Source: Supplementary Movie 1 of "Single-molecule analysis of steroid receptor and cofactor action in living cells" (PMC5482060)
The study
The authors follow individual molecules of steroid receptors and their cofactors in the nuclei of live 3617 mouse mammary adenocarcinoma cells, to measure how many are bound to chromatin and for how long.

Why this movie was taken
It belongs to a test of how the acquisition settings affect the tracking. The cells express the glucocorticoid receptor (GR) fused to HaloTag, labelled with the dye JF549; each bright spot is taken as a single GR molecule. GR is activated by hormone (the caption does not name it; the matching experiment in the text used dexamethasone). Imaging was by inclined-sheet (HILO) illumination with a 561 nm laser; the methods give a fixed 10 ms exposure. Three nuclei are side by side, differing in the interval between images: 15 ms (left), 200 ms (middle) and 2,000 ms (right). Red dashed lines mark the nuclear boundaries. The movie plays in real time. No clock or scale bar is visible in the frames supplied.

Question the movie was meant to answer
Does the interval between images change which GR molecules can be seen and followed, and for how long?

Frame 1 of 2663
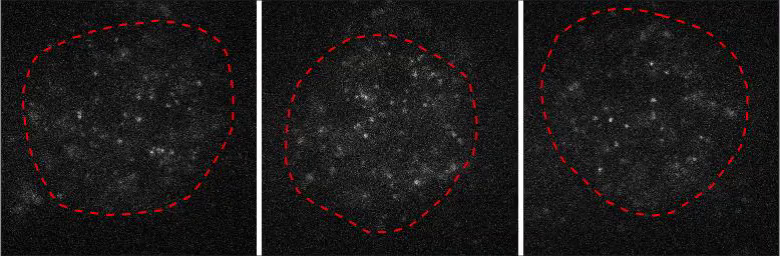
Glucocorticoid receptor (GR) is a hormone-activated transcription factor. From other work, unliganded GR waits mostly in the cytoplasm with chaperones; hormone sends it into the nucleus, where it diffuses, samples DNA and pauses at response elements, recruiting cofactors that alter transcription. In other cells about half of dexamethasone-activated GR is diffusing and the bound half stays for about 0.7 s or 2.3 s on average (PMC3954550), so a gene's response depends on repeated visits.

Here the three nuclei already hold receptor: each contains a few dozen JF549-labelled spots, scattered through the interior, with only faint signal outside the boundary. That fits hormone-activated, nuclear GR. The dye probably marks only a small fraction of the receptors, since single molecules can be separated. A spot in one image is not proof of binding. At the diffusion rate measured in that other work (about 1.3 µm²/s), GR moves only some 0.2 µm in 10 ms, so a mobile receptor can also register as a spot, a little blurred. Staying put over later images is the better test.

With equal exposures, the nuclei look much alike now. The sampling interval should matter over time: rapid imaging can follow mobile receptors and short visits but spends the dye quickly, while sparse imaging preserves dye for long visits and misses what happens between images.

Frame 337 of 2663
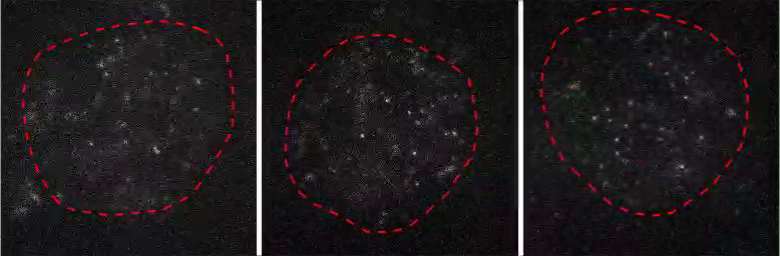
GR is exchanging on and off chromatin, but part of it stays in place for the whole interval. If each movie frame equals the 15 ms interval, about 5 s have passed. In the fastest-imaged nucleus about half of the spots have no counterpart in place 75 ms later, as expected of mobile receptors and very short stops, with some image noise. Roughly a third still do after 2 s, against about 2% by chance. One near the nuclear centre and one toward the edge facing the middle nucleus hold for nearly the whole interval, as receptors on slow-moving chromatin would.

The middle nucleus mixes turnover with a spot near the edge facing the slowest-imaged nucleus that stays lit throughout. The slowest-imaged nucleus changes in steps about 2 s apart, and about half of its spots recur in place at each update, including an interior one toward the middle nucleus. These are candidates for longer binding, or for repeat visits between images.

Visible spots fall by about a third in the fastest-imaged nucleus while the slowest-imaged one holds steady, after about 337 exposures against 3. That is a first sign of bleaching.

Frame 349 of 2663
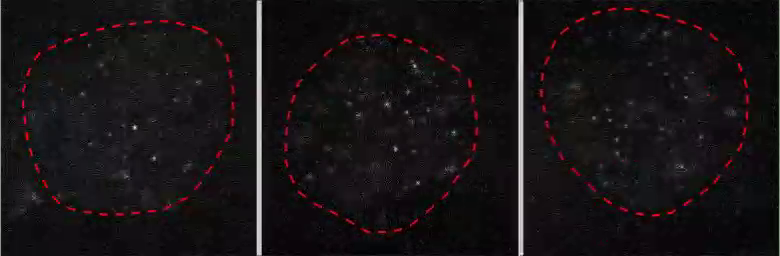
GR visits are turning over within a fraction of a second: about 180 ms has passed if each movie frame is 15 ms. In the fastest-imaged nucleus, one spot near the edge facing the middle nucleus holds its place throughout, as expected for a receptor carried on slow-moving chromatin. The bright interior pair is lost within about 30 ms. A diffuse patch, then a compact spot, later appears near that site, perhaps another receptor or the same one returning to focus. Another interior spot, new midway, remains nearby at the end, probably a fresh binding event.

The middle nucleus keeps one pattern, then updates once: some spots vanish and others appear, while one interior spot stays nearly in place. That gap hides whether each loss was unbinding, bleaching or movement out of focus. The slowest-imaged nucleus shows no new exposure, so its unchanged spots are not evidence of longer binding here. Haze drops in all three nuclei together at the end, probably from video re-encoding rather than bleaching.

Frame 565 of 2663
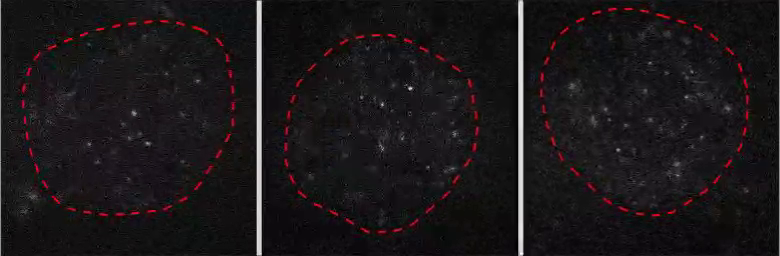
GR shows two kinds of behaviour over about 3 s: rapid turnover across most of the nucleus, and a few sites that stay occupied. In the fastest-imaged nucleus, many interior spots change every half second or so, ending as a new central group. A spot near the edge facing the middle nucleus, however, recurs in place throughout, and so does a steadier, dimmer one near the nuclear centre. That suggests either stably bound receptors whose dyes survive several hundred exposures, or successive receptors visiting the same chromatin regions.

The middle nucleus shows the same contrast: bright interior spots come and go, including a close pair, while a spot near the edge facing the slowest-imaged nucleus stays put. This strengthens the earlier hint of persistent occupancy there.

The slowest-imaged nucleus updates twice, 2 s apart. About half of its spots recur each time, although receptor exchange between exposures would be invisible.

The fastest-imaged nucleus is now clearly losing spots: it shows roughly half its starting number, while the slowest-imaged one is unchanged. Bleaching by some 565 exposures is the likeliest cause, because unbinding alone would be balanced by new arrivals.

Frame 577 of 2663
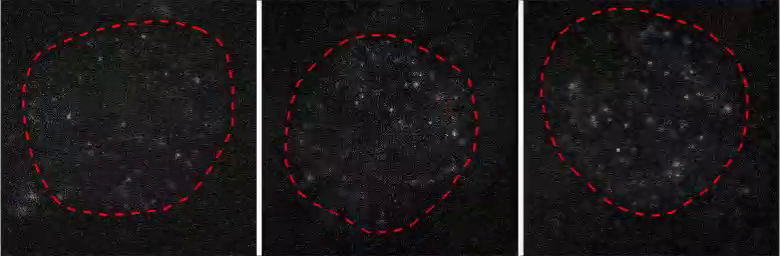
GR is leaving and taking up sites quickly, over about 180 ms if the 15 ms assumption holds. In the fastest-imaged nucleus, the central group comes apart: its brightest spot shifts slightly and is still visible after about 60 ms, while its neighbours fade, and all are gone by about 150 ms. The shift fits a receptor moving locally before release or loss of focus, though bleaching remains possible. New spots appear elsewhere, one on the side away from the middle nucleus. The spot near the edge facing the middle nucleus persists, extending its candidate long stay.

The middle nucleus updates once, losing its central cluster and its brightest upper spot. Dimmer signal appears close to that upper site, but the gap hides whether the same receptor moved or another arrived. Its edge site stays occupied.

The slowest-imaged nucleus shows the same pattern throughout, so it adds no binding information. The brief dimming there also affects the panel dividers, confirming it is not bleaching.

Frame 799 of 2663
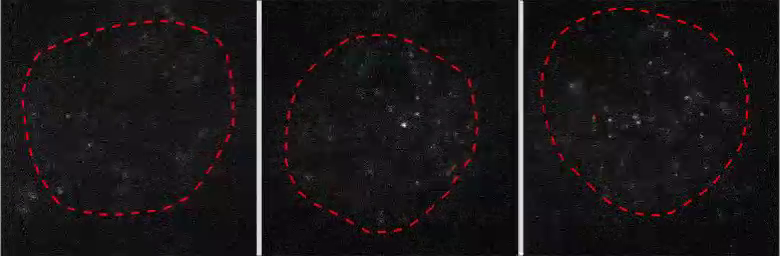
GR gives up some of its longest-occupied sites in this interval, about 3.3 s. In the middle nucleus, the bright spot near the edge facing the slowest-imaged nucleus, lit since the start, drops sharply after about 10.4 s; only dimmer signal remains there, perhaps another receptor at the same place. In the fastest-imaged nucleus, the steady spot near the nuclear centre also vanishes abruptly, after about 11 s in place. Sudden loss fits a single dye bleaching or a receptor releasing, rather than slow drift out of focus.

Elsewhere interior spots keep turning over, and a bright new one ends near the centre of the middle nucleus, so receptors are still arriving. In the fastest-imaged nucleus, a spot toward the edge facing the middle nucleus stays in place and a close neighbour recurs, both fading only as the whole picture dims at the end. The newer spot on the opposite side is still detectable at its site, perhaps another long visit.

The slowest-imaged nucleus updates twice, about 2 s apart, which supports the 15 ms timing. About half of its spots recur, one in its upper interior in all three exposures, consistent with binding over about 4 s or with repeat visits.

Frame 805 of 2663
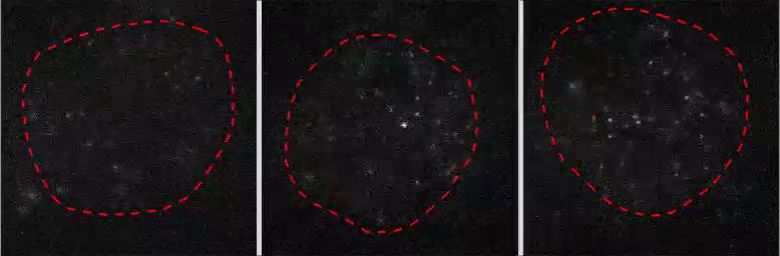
In the fastest-imaged nucleus, GR stays at its sites through these 90 ms rather than moving. On the side away from the middle nucleus, the long-watched spot and another deeper inside hold their positions; the deeper one dims. Staying put across several exposures fits receptors held on chromatin, since a freely diffusing receptor would probably have moved away.

Near the edge facing the middle nucleus, two spots sharpen again, and so does one in the lower interior. All three lie where they were before the picture softened, and they return together. Their brief fading is therefore a video effect, not unbinding followed by new binding. The stay toward the edge now reaches about 12 s, if a single receptor is responsible.

The middle and slowest-imaged nuclei show no new exposure, so exchange in them would go unseen.

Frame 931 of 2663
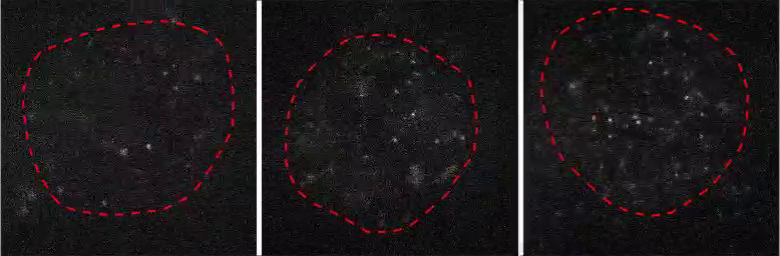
GR keeps some sites occupied while most visits turn over, across about 1.9 s. In the fastest-imaged nucleus, spots recur near the edge facing the middle nucleus and end as a clear group of three, one of which has been in place for more than 13 s. The receptor in the lower interior stays within a small region for about 1 s, then is lost. A new visit begins higher up, is joined by a neighbour, and both remain at the end. The long-watched spot on the opposite side weakens and is lost near the end, about 5 s after it appeared, so its stay ends by release, bleaching or loss of focus.

In the middle nucleus, the brightest spot is gone within about 0.3 s, and the interior pattern is replaced in nearly every view. The dimmer signal left at the edge facing the slowest-imaged nucleus recurs for about 1 s and then weakens, while new spots form just inside. Release, bleaching and focus loss all remain possible.

The slowest-imaged nucleus holds one exposure throughout, so its exchange is hidden.

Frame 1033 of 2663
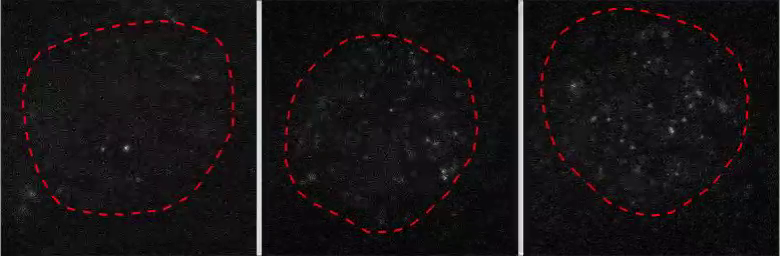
GR ends its longest visible stay in the fastest-imaged nucleus during this 1.5 s. The spot toward the edge facing the middle nucleus, in place since about 0.5 s, is lost by about 15 s. If it was one molecule, its dye survived close to 1,000 exposures; successive receptors at one site remain possible.

Meanwhile GR briefly occupies, then re-occupies, the lower interior. The pair there breaks up: one receptor is lost within about 0.25 s and its neighbour by about 0.5 s. A new pair then builds nearby, with one spot detectable first and both holding position for at least the last 0.5 s. Because the second lies close to a vacated site, rebinding or a fresh receptor on nearby chromatin is possible.

The middle nucleus changes in nearly every view, ending with a tight bright pair near the edge facing the slowest-imaged nucleus. The slowest-imaged nucleus updates once early: its central row is replaced, though other positions recur.

The fastest-imaged nucleus holds under 40% of its starting spots, the middle about three quarters and the slowest nearly all, after roughly 1,000, 75 and 8 exposures. That order is what bleaching would give.

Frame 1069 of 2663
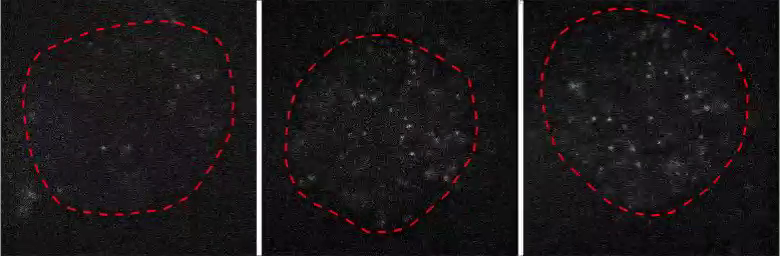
GR holds a pair of sites in the fastest-imaged nucleus for almost all of this 0.54 s, making that lower-interior visit about 1 s long. In the last 90 ms the brighter spot loses most of its brightness and looks diffuse while its neighbour stays compact, so the change is local. The brighter spot had been two to three times as bright as typical spots here. It may have held two or more labelled receptors close together, one of which has now released or bleached; a single receptor loosening from its site or drifting out of focus would also fit. Near the edge facing the middle nucleus, two or three spots are clearer at the end, as the whole picture recovers from dimming, so labelled receptor is still available despite the sparse field.

The middle nucleus refreshes about three times. Its tight edge pair weakens at the first update, and an upper-interior pair gives way to a short string of spots, then three separate ones, suggesting successive visits to neighbouring chromatin.

The slowest-imaged nucleus updates only at the end: its brightest central spot is lost, but several positions recur after 2 s, fitting longer binding or repeat visits.

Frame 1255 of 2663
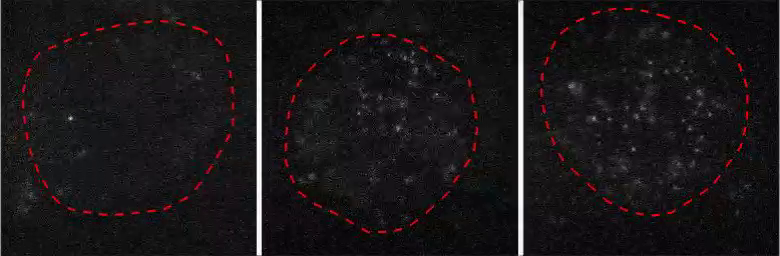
GR holds a few sites for seconds while the fastest-imaged nucleus runs short of visible receptor, over about 2.8 s. There, the lower-interior spot that stayed compact keeps its place for about 1.9 s more, then is lost abruptly. Its visit lasted just over 3 s, with the dye surviving roughly 200 exposures. Its dimmed neighbour stays lit at its site for about 0.3 s before going dark. Loss in two stages from one site fits two labelled receptors leaving or bleaching in turn, though partial focus loss is possible. The region near the edge facing the middle nucleus recurs throughout, ending diffuse. A single bright spot then appears away from that edge, so labelled receptor can still arrive.

In the middle nucleus, bright interior spots turn over in almost every view, but the site close to the edge facing the slowest-imaged nucleus recurs for about 2.3 s before fading. The slowest-imaged nucleus updates once, with several positions recurring.

Both slower-sampled nuclei remain well populated after about 95 and 10 exposures, against about 1,255. This strengthens the case for bleaching in the fastest-imaged nucleus, although differences in labelling or focus could contribute.

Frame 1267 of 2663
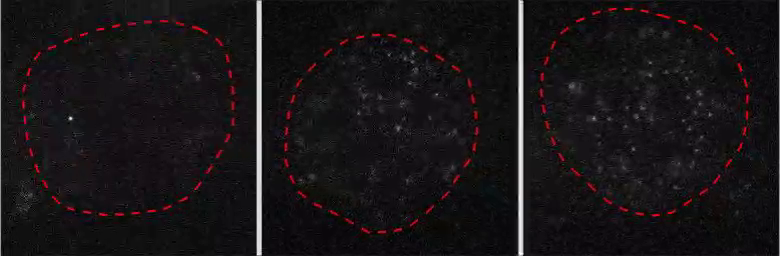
One GR molecule stays put in the fastest-imaged nucleus for this 180 ms, probably held on chromatin. The newly arrived spot away from the middle nucleus remains compact and in place through about 12 sampling intervals, whereas a freely diffusing receptor would probably have moved away or blurred. This supports reading its arrival as a binding event, but it is too soon to call the visit long.

Signal near the edge facing the middle nucleus becomes unclear after about 60 ms, then returns weakly at nearly the same place. The dip coincides with dimming of the panel dividers, so it is probably re-encoding and gives no evidence of unbinding and rebinding. Few other spots are clear in this nucleus, in keeping with a depleted pool of unbleached receptor.

The middle and slowest-imaged nuclei show no new exposure, so their unchanged spots say nothing about residence time here.

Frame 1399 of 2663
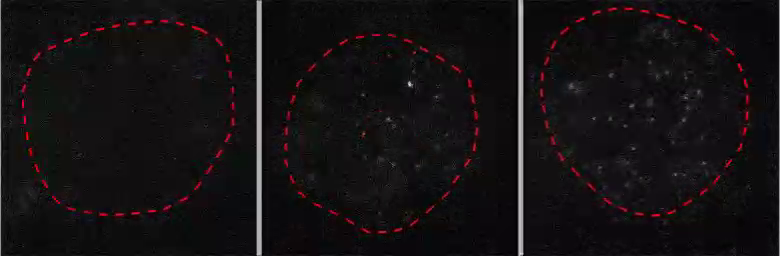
GR visits in the fastest-imaged nucleus are becoming too scarce to follow over these 2 s. The receptor on the side away from the middle nucleus is lost within about 0.14 s, suddenly and from full brightness. Its whole visit lasted 0.3 to 0.45 s and ended by release or bleaching, a stay that sampling every 2 s would probably miss. Near the edge facing the middle nucleus, a small group remains faintly lit for nearly the whole interval. It becomes unclear only at the very end, when the panel dividers dim too, so that final loss is probably a video effect.

Under the same dimming, the middle nucleus still shows bright receptors. Its brightest spot moves from the lower edge to the centre to the upper interior at successive views about 0.33 s apart, probably different molecules making separate visits. The slowest-imaged nucleus updates once and stays well populated, with several positions recurring, including one near the edge facing the middle nucleus.

This local depletion strengthens the case that frequent exposure is exhausting dye, rather than GR abandoning chromatin.

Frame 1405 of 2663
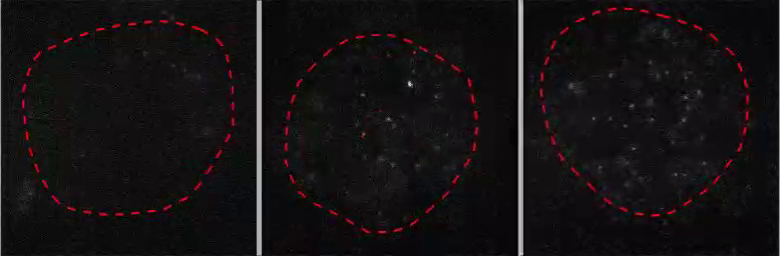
The fastest-imaged nucleus still holds a little labelled GR that can be detected. Within about 90 ms, faint spots become visible again in its upper interior, toward the edge facing the middle nucleus. They lie at sites that were lit just before the picture dimmed, and fine grain returns across the nucleus at the same time. They are therefore most simply the same occupied sites showing through again, not receptors newly stopping on chromatin.

The spots remain few and dim, so depletion of unbleached dye is still the likelier overall reading.

The middle and slowest-imaged nuclei show no new exposure, so their unchanged spots say nothing about GR residence here.

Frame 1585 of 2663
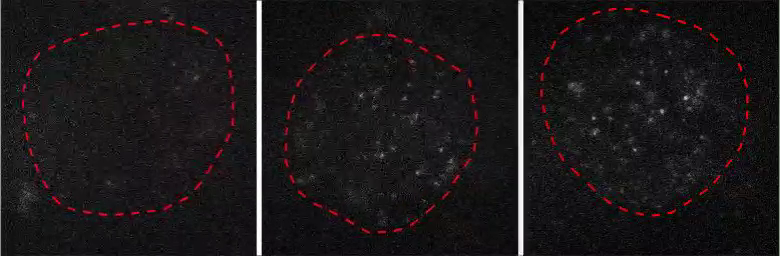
GR keeps returning to one region of the fastest-imaged nucleus over this 2.7 s, though few labelled molecules remain. Spots in its upper interior, near the edge facing the middle nucleus, recur faintly in several views and sharpen to two at the end. This could be one long-bound receptor flickering or successive visits to neighbouring chromatin. The nucleus stays sparse although the panel dividers are bright again, so depletion is not merely a video effect; bleaching remains the likeliest cause.

In the middle nucleus, a tight central group of about half a dozen spots appears by 0.45 s and thins to one or two. A bright spot there recurs for about 0.9 s, then is lost. Another group forms nearer the slowest-imaged nucleus and blurs, and receptors finish scattered along that side, so arrivals continue.

The slowest-imaged nucleus updates once. Several spots recur while bright new ones appear, consistent with some receptors staying bound for at least 2 s, or with unseen exchange at those sites.

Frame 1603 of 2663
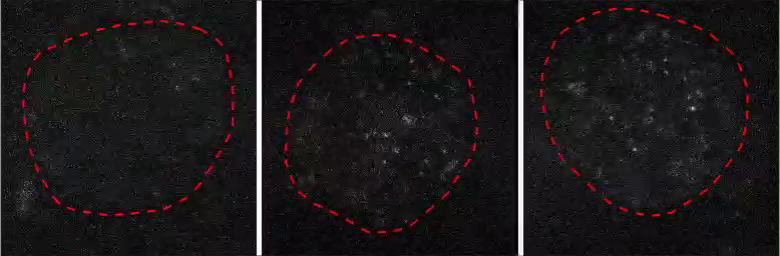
In the fastest-imaged nucleus, GR occupancy shifts between two neighbouring sites over about 0.27 s. The receptor nearer the edge facing the middle nucleus holds its place for at least 135 ms, then turns diffuse and weak. A spot just inside it sharpens where there was only faint signal, and stays put to the end. The two are visible together midway, so this is more likely two receptors at nearby sites than one hopping across. Another receptor deeper inside is clear in only one view, a candidate brief visit that slower sampling would probably miss.

The middle nucleus updates twice. One bright interior spot replaces most of the scattered receptors, then is itself gone as a loose central group appears; such quick reversals fit short visits.

The slowest-imaged nucleus updates once. Its lower-central spot recurs in place, perhaps bound for about 2 s. Its brightest spot is replaced by one slightly displaced, which could be chromatin motion or a different receptor.

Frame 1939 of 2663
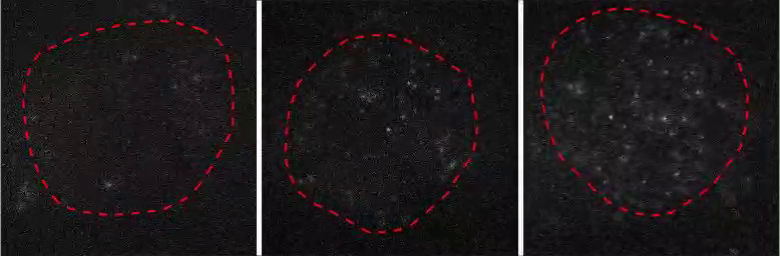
GR is still visiting chromatin in all three nuclei over about 5 s. In the fastest-imaged nucleus, a compact receptor appears on the side away from the middle nucleus about 1 s in and shifts within a small region for almost a second. It blurs, and a dimmer spot then sharpens close by and holds still for about 1.6 s before it is lost. A receptor slowing until chromatin captures it would look like this, though a second molecule is possible. Another receptor then arrives in the lower interior, so the labelled pool is depleted but not exhausted.

In the middle nucleus, nearly the whole central group is replaced within 0.84 s, and a bright central receptor that appears then is lost by the next view. By contrast, an upper-interior spot, recurring since the first seconds, stays lit for some 4.6 s more and then drops out in one step. That is occupancy of about 28 s, by one receptor or by repeat visits.

The slowest-imaged nucleus updates twice. One interior spot toward the middle nucleus keeps its place in all three exposures, as it has in every exposure since the start, now about 28 s.

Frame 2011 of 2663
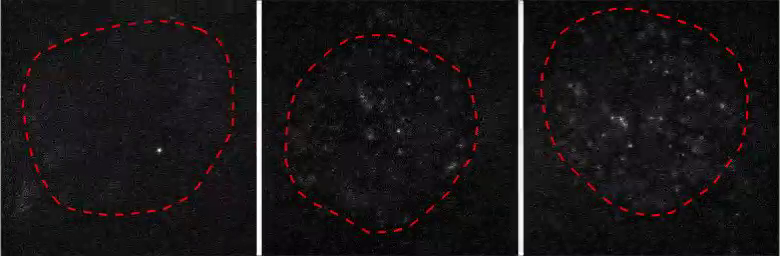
One GR molecule probably settles onto chromatin in the fastest-imaged nucleus during this 1.1 s. The earlier lower-interior receptor fades within about 0.2 s. A compact spot then appears deeper inside; within about 0.2 s a bright spot lies slightly displaced from it and holds its place for at least 0.5 s. The first spot may be the same receptor moving just before capture, or another molecule. Almost nothing else is clear there, so this visit is easy to follow despite the depleted dye.

In the middle nucleus, an upper-interior receptor recurs in two views about 0.2 s apart, then is lost as a central one takes over, again fitting short visits.

The slowest-imaged nucleus updates once. The site toward the middle nucleus, lit in every exposure since the start, still has a spot very close to it, now at one end of a tight new string. Its occupancy so far is about 30 s, with several receptors now converging on one chromatin region, although newcomers may have replaced the original between exposures.

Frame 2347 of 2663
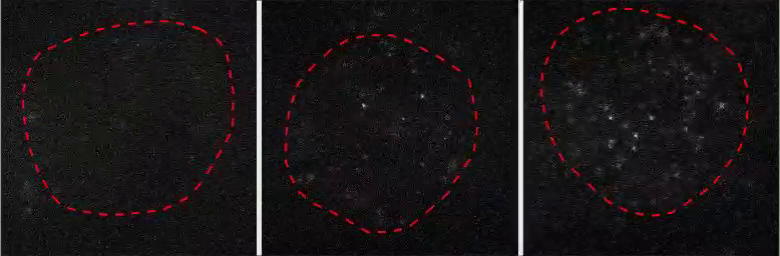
GR shows both its mobile and its stable side over these 5 s. In the fastest-imaged nucleus, the bright settled receptor is gone within about 75 ms of the start. Soon afterwards a compact spot roams the interior for about 2 s. It shifts roughly ten times as far between views 75 ms apart as the long-lasting spots do, sometimes blurs, and crosses about a third of the nucleus. So few labelled receptors remain that this is probably one diffusing molecule, though a fainter second spot is nearby at times. Only rapid sampling can follow it.

The slowest-imaged nucleus updates twice. Most of its tight string breaks up, but the spot at the end toward the middle nucleus recurs in both new exposures, taking that site to about 34 s of occupancy. Another, near the edge away from the middle nucleus, recurs across about 4 s. Both fit stable binding, although exchange between exposures would be hidden.

The middle nucleus now shows about half its starting spots. After some 175 exposures the fastest-imaged nucleus had lost only about a fifth, so bleaching per exposure may not be the whole cause; focus drift or different illumination could contribute.

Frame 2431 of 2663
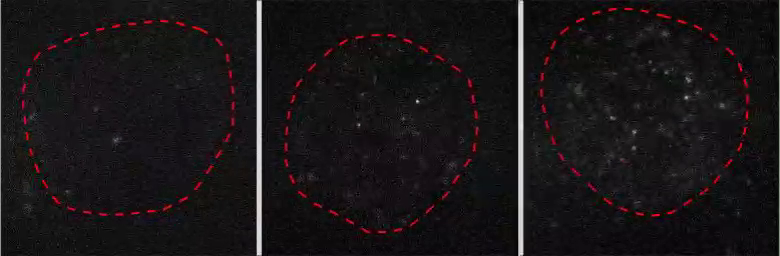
One GR molecule roams a small part of the fastest-imaged nucleus, so the labelled pool is still not exhausted. A diffuse patch appears in the lower interior about 0.4 s in and recurs there, tightening to a compact spot, blurring, then ending compact but displaced. Its position changes between views far more than that of the spots that held still for seconds earlier, so it is probably a mobile or loosely confined receptor moving sideways and in depth, rather than one settled on chromatin. A second receptor may also have taken its place. A fainter spot higher up recurs over the last 0.4 s, and its shift does not match, so drift of the whole nucleus does not explain the displacement.

In the middle nucleus, the upper-interior spot toward the slowest-imaged nucleus recurs in every view, suggesting a stay of at least 1.3 s. The brightest spot on its other side dims within 0.2 s, and another later appears nearby.

The slowest-imaged nucleus updates once. One central spot is lost, but a lower-central pair recurs, and the site toward the middle nucleus is still lit, now for about 36 s.

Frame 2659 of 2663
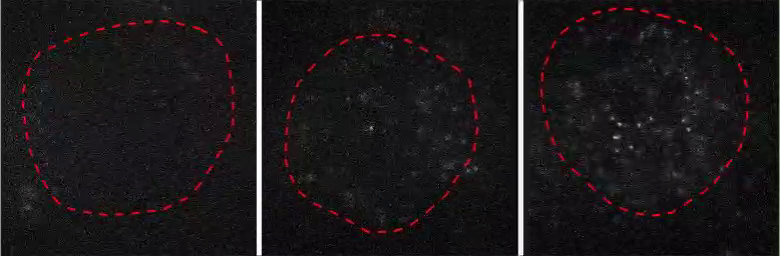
GR keeps cycling on and off chromatin over this last 3.4 s, but how much can be seen depends on how much lit dye each nucleus has left. In the fastest-imaged nucleus, the lower-interior receptor is lost within about 0.2 s. One near the edge away from the middle nucleus then gives the clearest visit of this stretch: it appears suddenly, stays in place for about 1 s, and drops out over about 0.1 s. A diffuse patch follows in the lower interior, and the nucleus ends with no clear spot.

In the middle nucleus, bright interior spots change in every view, while a site at the edge facing the slowest-imaged nucleus recurs for about 1.7 s.

The slowest-imaged nucleus updates once, revealing a lower-central group of about seven spots. Several older sites are still lit, including the one toward the middle nucleus, occupied in every exposure for 38 s.

After roughly 2,660, 200 and 20 exposures, about a tenth, half and nearly all of the starting spots remain. The order fits bleaching, but the middle nucleus has lost more than the fastest-imaged one had after 200 exposures. Each interval is shown in only one nucleus, so focus or illumination may differ.

